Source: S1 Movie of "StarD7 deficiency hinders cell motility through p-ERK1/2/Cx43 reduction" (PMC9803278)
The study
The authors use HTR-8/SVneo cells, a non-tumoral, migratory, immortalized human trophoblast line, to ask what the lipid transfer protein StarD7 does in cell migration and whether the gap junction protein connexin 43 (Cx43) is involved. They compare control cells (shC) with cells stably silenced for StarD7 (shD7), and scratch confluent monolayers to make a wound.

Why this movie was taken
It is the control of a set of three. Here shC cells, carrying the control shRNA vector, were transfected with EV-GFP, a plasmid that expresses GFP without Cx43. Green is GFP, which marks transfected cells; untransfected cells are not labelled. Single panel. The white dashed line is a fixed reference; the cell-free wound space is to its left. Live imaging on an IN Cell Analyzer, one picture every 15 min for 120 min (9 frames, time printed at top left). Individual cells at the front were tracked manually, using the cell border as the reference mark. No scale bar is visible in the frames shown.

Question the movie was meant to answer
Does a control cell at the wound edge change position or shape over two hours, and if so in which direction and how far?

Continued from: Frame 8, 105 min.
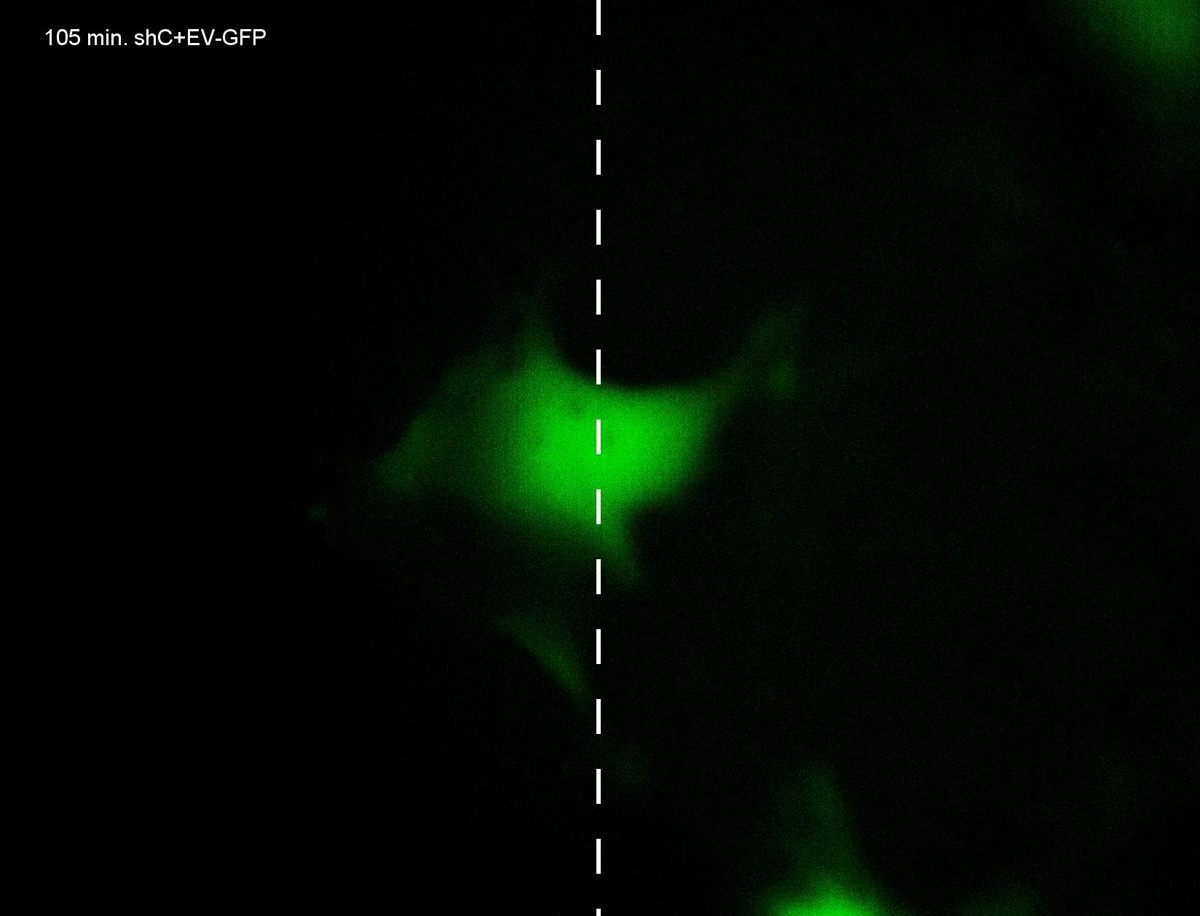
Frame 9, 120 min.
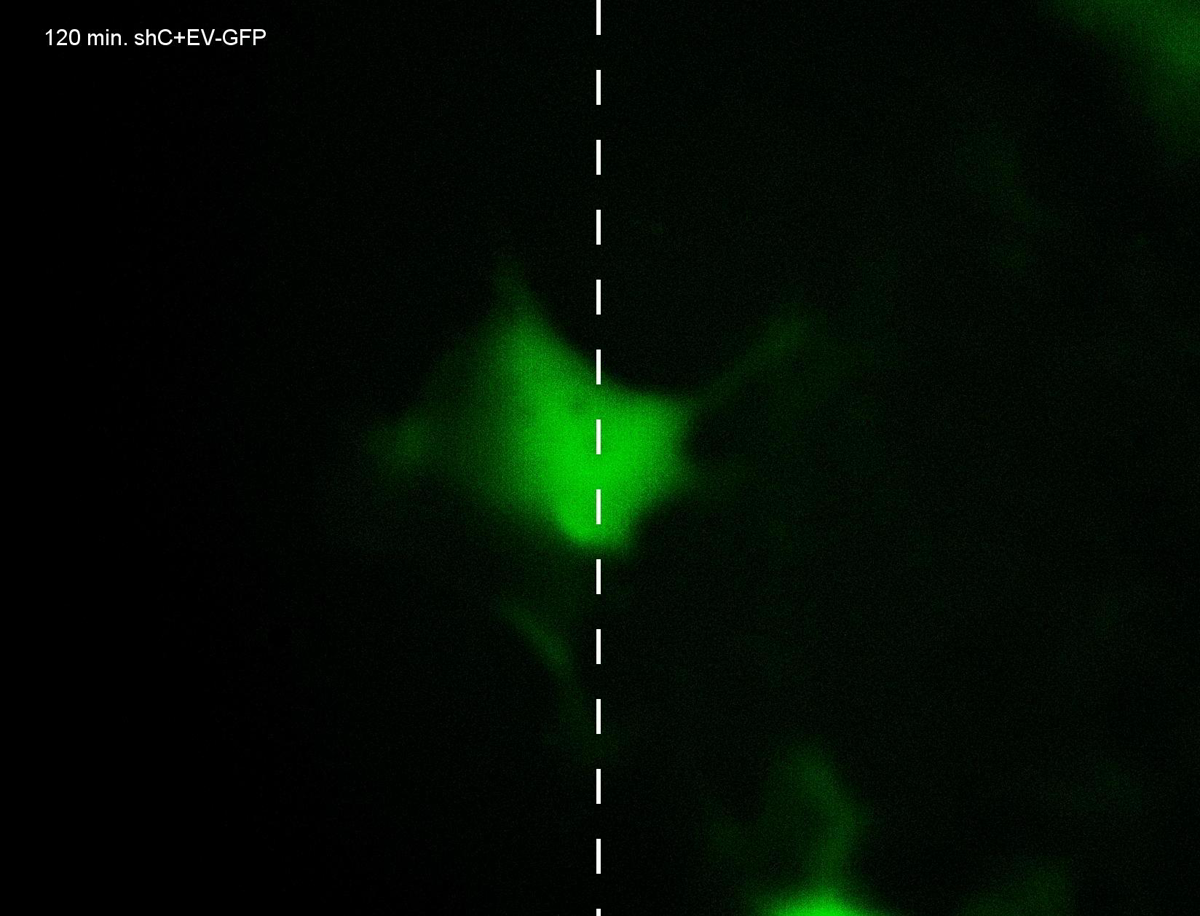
The nucleus pauses and turns while the cell pulls in its rear and redistributes its cytoplasm. The middle nucleolus stays almost in place and the others swing around it by roughly 20 degrees, opposite to the turn seen between 15 and 30 min. The body's rear margin nevertheless moves wound-ward, so contraction is probably compacting the cell behind a nearly stationary nucleus. The rear tail is drawn into a long, thin strand with its far end still in place, supporting a residual adhesion. The flank tether shortens into a rounded, GFP-rich lobe, probably taking up some of the displaced cytoplasm.

At the front, the upper projection fills and lengthens obliquely into the gap, while the leading lamella keeps its GFP signal and its tip gains little, so protrusion may be turning along the wound edge. Thin cytoplasm still links the body to the lower ridge, which favours a stretched lamella over detached membrane.

Over two hours, this control cell moved into the wound in steps. Its nucleus ended roughly one nuclear length nearer the gap, by an oblique path of about 1.3 to 1.4 nuclear lengths. One cell cannot set the population's speed.

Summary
A migrating trophoblast couples actin-driven spreading at the front, adhesion to the substrate, and myosin contraction that brings up the nucleus and rear. Here only shape and GFP distribution are visible, so those molecular steps are inferred. At 0 min the cell was already polarized, with thin cytoplasm toward the wound and a long tail among its neighbours. By 15 min it had withdrawn a lobe lying along the wound edge, and by 30 min a lamella reached farther into the gap while the nucleus nearly stalled and rotated by about 20 degrees. From 45 to 60 min the nucleus advanced obliquely, mostly along the edge, as the tail drew in. From 75 to 105 min it moved almost straight into the gap, its leading nucleolus reaching the reference line at 75 min, and late leading-tip gains were small. By 120 min the rear body had compacted, the nucleus had paused and turned partly back, and cytoplasm filled a new projection directed obliquely along the edge. A thin rear strand remained, so detachment was incomplete.

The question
Yes: this control cell changed both position and shape, with net movement into the wound. Comparing 0 with 120 min, the nucleoli moved roughly one nuclear length wound-ward and about half a length along the edge, and the dim leading edge advanced wound-ward by a similar amount. The path was oblique at first (0 to 60 min), then more direct (60 to 105 min), with pauses around 30 and 120 min. The elongated, long-tailed cell became compact, with new projections. Neighbours moved unequally, so uniform drift does not explain this. The movie answers direction and shape clearly for this cell, but distance only in nuclear lengths: no scale bar is visible and the front is faint. One cell cannot establish control speed or any StarD7 or Cx43 effect.

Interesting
1. The front reorients: the lower lamella thins to a faint sheet by 90 min while an upper projection fills by 120 min. Actin assembly may switch between competing protrusions. The shape change is clear, the mechanism a guess. Image F-actin and a Rac activity reporter, then activate Rac locally.

2. Nuclear advance is uneven, and the nucleus turns most when it advances least: about 20 degrees one way by 30 min with the rear anchored, and a similar turn back by 120 min. Rear adhesion may limit translocation while cytoskeletal realignment turns the nucleus. Confidence is good for the first turn, moderate for the second, whose nucleoli are faint, and low for cause at 15-min sampling. Image paxillin, a nuclear marker and actin faster, then cut the tail by laser or inhibit ROCK.

3. A ridge beside the front stays nearly in place from 90 to 120 min while the body passes, and dims. A thin sheet joins it to the body throughout, so it is probably the edge of a stretched, adherent lamella losing cytoplasm rather than left-behind membrane; confidence is moderate. A membrane marker with TIRF would test continuity, and photobleaching GFP in the ridge would test exchange with the body.

